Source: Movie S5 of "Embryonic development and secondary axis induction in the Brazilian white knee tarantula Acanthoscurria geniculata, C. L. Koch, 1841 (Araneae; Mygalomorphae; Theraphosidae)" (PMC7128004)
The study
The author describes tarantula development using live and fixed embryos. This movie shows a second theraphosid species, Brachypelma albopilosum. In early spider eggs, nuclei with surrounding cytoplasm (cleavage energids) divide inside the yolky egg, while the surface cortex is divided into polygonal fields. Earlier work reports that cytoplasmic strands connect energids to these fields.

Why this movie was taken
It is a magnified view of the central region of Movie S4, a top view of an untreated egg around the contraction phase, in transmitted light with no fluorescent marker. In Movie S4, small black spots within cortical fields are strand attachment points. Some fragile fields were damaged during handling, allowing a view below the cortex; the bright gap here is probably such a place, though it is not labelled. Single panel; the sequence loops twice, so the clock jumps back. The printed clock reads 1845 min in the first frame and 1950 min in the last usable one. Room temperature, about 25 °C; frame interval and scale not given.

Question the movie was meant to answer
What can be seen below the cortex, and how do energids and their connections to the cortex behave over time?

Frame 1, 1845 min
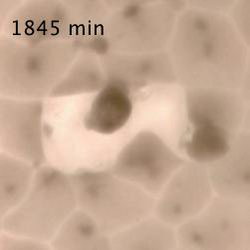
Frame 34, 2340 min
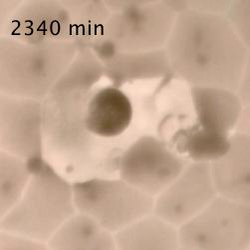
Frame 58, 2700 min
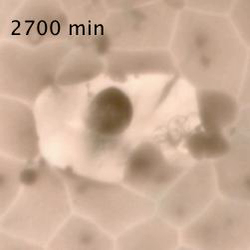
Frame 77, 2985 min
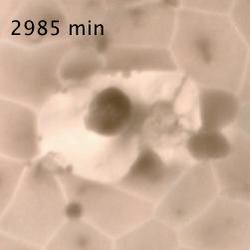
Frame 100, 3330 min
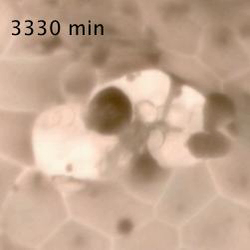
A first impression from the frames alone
A deep mass travels an arc around and beneath the sphere, then sharpens toward the surface. Seen: haze beside the sphere at about 2040-2205 min gathers into a rounded mass at 2400-2565, passes beneath the sphere and emerges on the opposite side by 2940. Its successive positions follow the sphere's contour rather than a straight line. By 3060-3180 it becomes darker and better defined with paired lobes. Inference: this could be an energid migrating and rising toward the cortex, cytoplasm flowing around an obstacle, or material tethered to the sphere. The path and gain in definition before contraction are not explained by simple leakage.

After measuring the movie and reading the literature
Deep body slips under a floating sphere
Through a tear in one tarantula egg's surface, a soft deep body, probably a nucleus with its cytoplasm, drifts along a bent path that passes beneath a stationary dark sphere rather than around it, and looks crisper and joined to strands once the egg contracts.

What cannot be settled comes first: this is one body in one damaged egg, without a nuclear label or depth data, and it is mostly hidden for about an hour and a half. Its identity as an energid, its rise and any pulling by strands are inferences.

Early tarantula energids, nuclei wrapped in cytoplasm, lie in the yolk and are tied to the egg surface by strands. A tear in this Brachypelma egg lets us look down at them. The first reader saw a soft mass travel an arc around and beneath a dark sphere and then sharpen. The mass and its passage beneath are real; following the sphere's contour is not supported where it can be tested.

Only the first 147 frames are independent; the film then plays backward. The sphere, ~109 um wide, hardly moves. From frame 46 (2520 min) to 84 (3090 min) a body slides from lower left to the sphere's lower edge and emerges at the right, as one continuous band in a polar kymograph. Because the sphere hides part of the body, I fitted only visible pixels, with a method that recovered known distances in simulations. The distance from the sphere centre falls from 50 to 18 px and rises to 38. In 7 of 20 sampled frames, all between 66 and 78, a body lying beside the sphere is excluded: it overlaps the sphere. The remaining 13 frames do not decide, and in frames 56-64 it may skirt the edge. The path is bent, not strictly straight. The haze before ~2430 min is patchy, with two patches at once, so its continuity with the mass is unproven.

The mass is crisper by 3100-3270 min while the sphere edge is not, but cortex sharpness also steps up at frames 75-78 and the paper used focus-stacked projections. Paired lobes cannot be told from overlapping bubbles. The change coincides with contraction, when other diffuse bodies condense too (by eye). Strands meet the mass at frames 90-100, yet the one strand visible earlier does not point at it until their outlines merge. Later the mass drifts back as the cortex collapses. An energid remains the best identity, about 70%.

The paper already reports energids moving along connecting strands in this very movie. Its Fig. S3 e,e' was not provided. Varied nuclear paths are known in crickets. What is left is a measured sideways route of one body, and its striking arc is mostly the sphere hiding part of it.

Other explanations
1) Two bodies, one hidden for good under the sphere and another emerging: about 20%. For: little is visible at f66-72, where fit r2 is lowest (~0.5). Against: continuous band.
2) Body tethered to or flowing round the sphere's edge: about 5-10%. For: f56-64 are compatible with skirting the edge. Against: f66-78 overlap the sphere (7 of 7 sampled frames); sphere does not move.
3) Passive cytoplasm or yolk debris at a wound: about 20-25%. For: damaged site, bubbles, later backward drift with cortex collapse. Against: coherent for ~9 h, starts ~8 h before whole-egg contraction, strands meet it.
4) Sharpening from focus or stacking alone: about 30%. For: cortex sharpness step f75-78, Helicon Focus projections. Against: sphere edge no sharper; other bodies condense at that stage.
Rivals overlap and do not sum to 100%.

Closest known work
PMC7128004 (opened, passages and one long section): nearest; same egg and movie, reports energids moving along cortex strands and the cortex collapsing on them. Left as new: only a measured sideways path of one body under a sphere. 
PMC9259616 (opened, passages): cricket nuclei tracked with labels, moving actively on varied paths, modelled by asymmetric pulling; insect, no strands or wound. Indirect or non-radial routes are thus known in kind. 
PMC4982120 (opened, passages): Parasteatoda energids reach the periphery before contraction; cells already formed; no strand view. 
PMC7082966 (opened, little relevant): Parasteatoda cellular by 16 nuclei. 
Other results seen as titles and openings only.

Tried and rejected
Red-minus-green haze map: dominated by compression blocks and saturated background. Gaussian centroid tracking: simulation showed bias toward the sphere under occlusion and wrong-side jumps; replaced by the ring fit with simulated positive controls. A strictly straight chord: favoured by the first ring test, but the fuller fit bends up to ~8-9 px, so I withdraw 'straight'. Strand extrapolation as proof of travel along a strand: misses too large until the outlines merge. Whole-egg motion pulses as cleavage marker: none clear at 2040-2900 min. Another S4 wound: window too small. S1, S2: no comparable passage. Late colour centroid: contaminated by the cortex after ~f102.

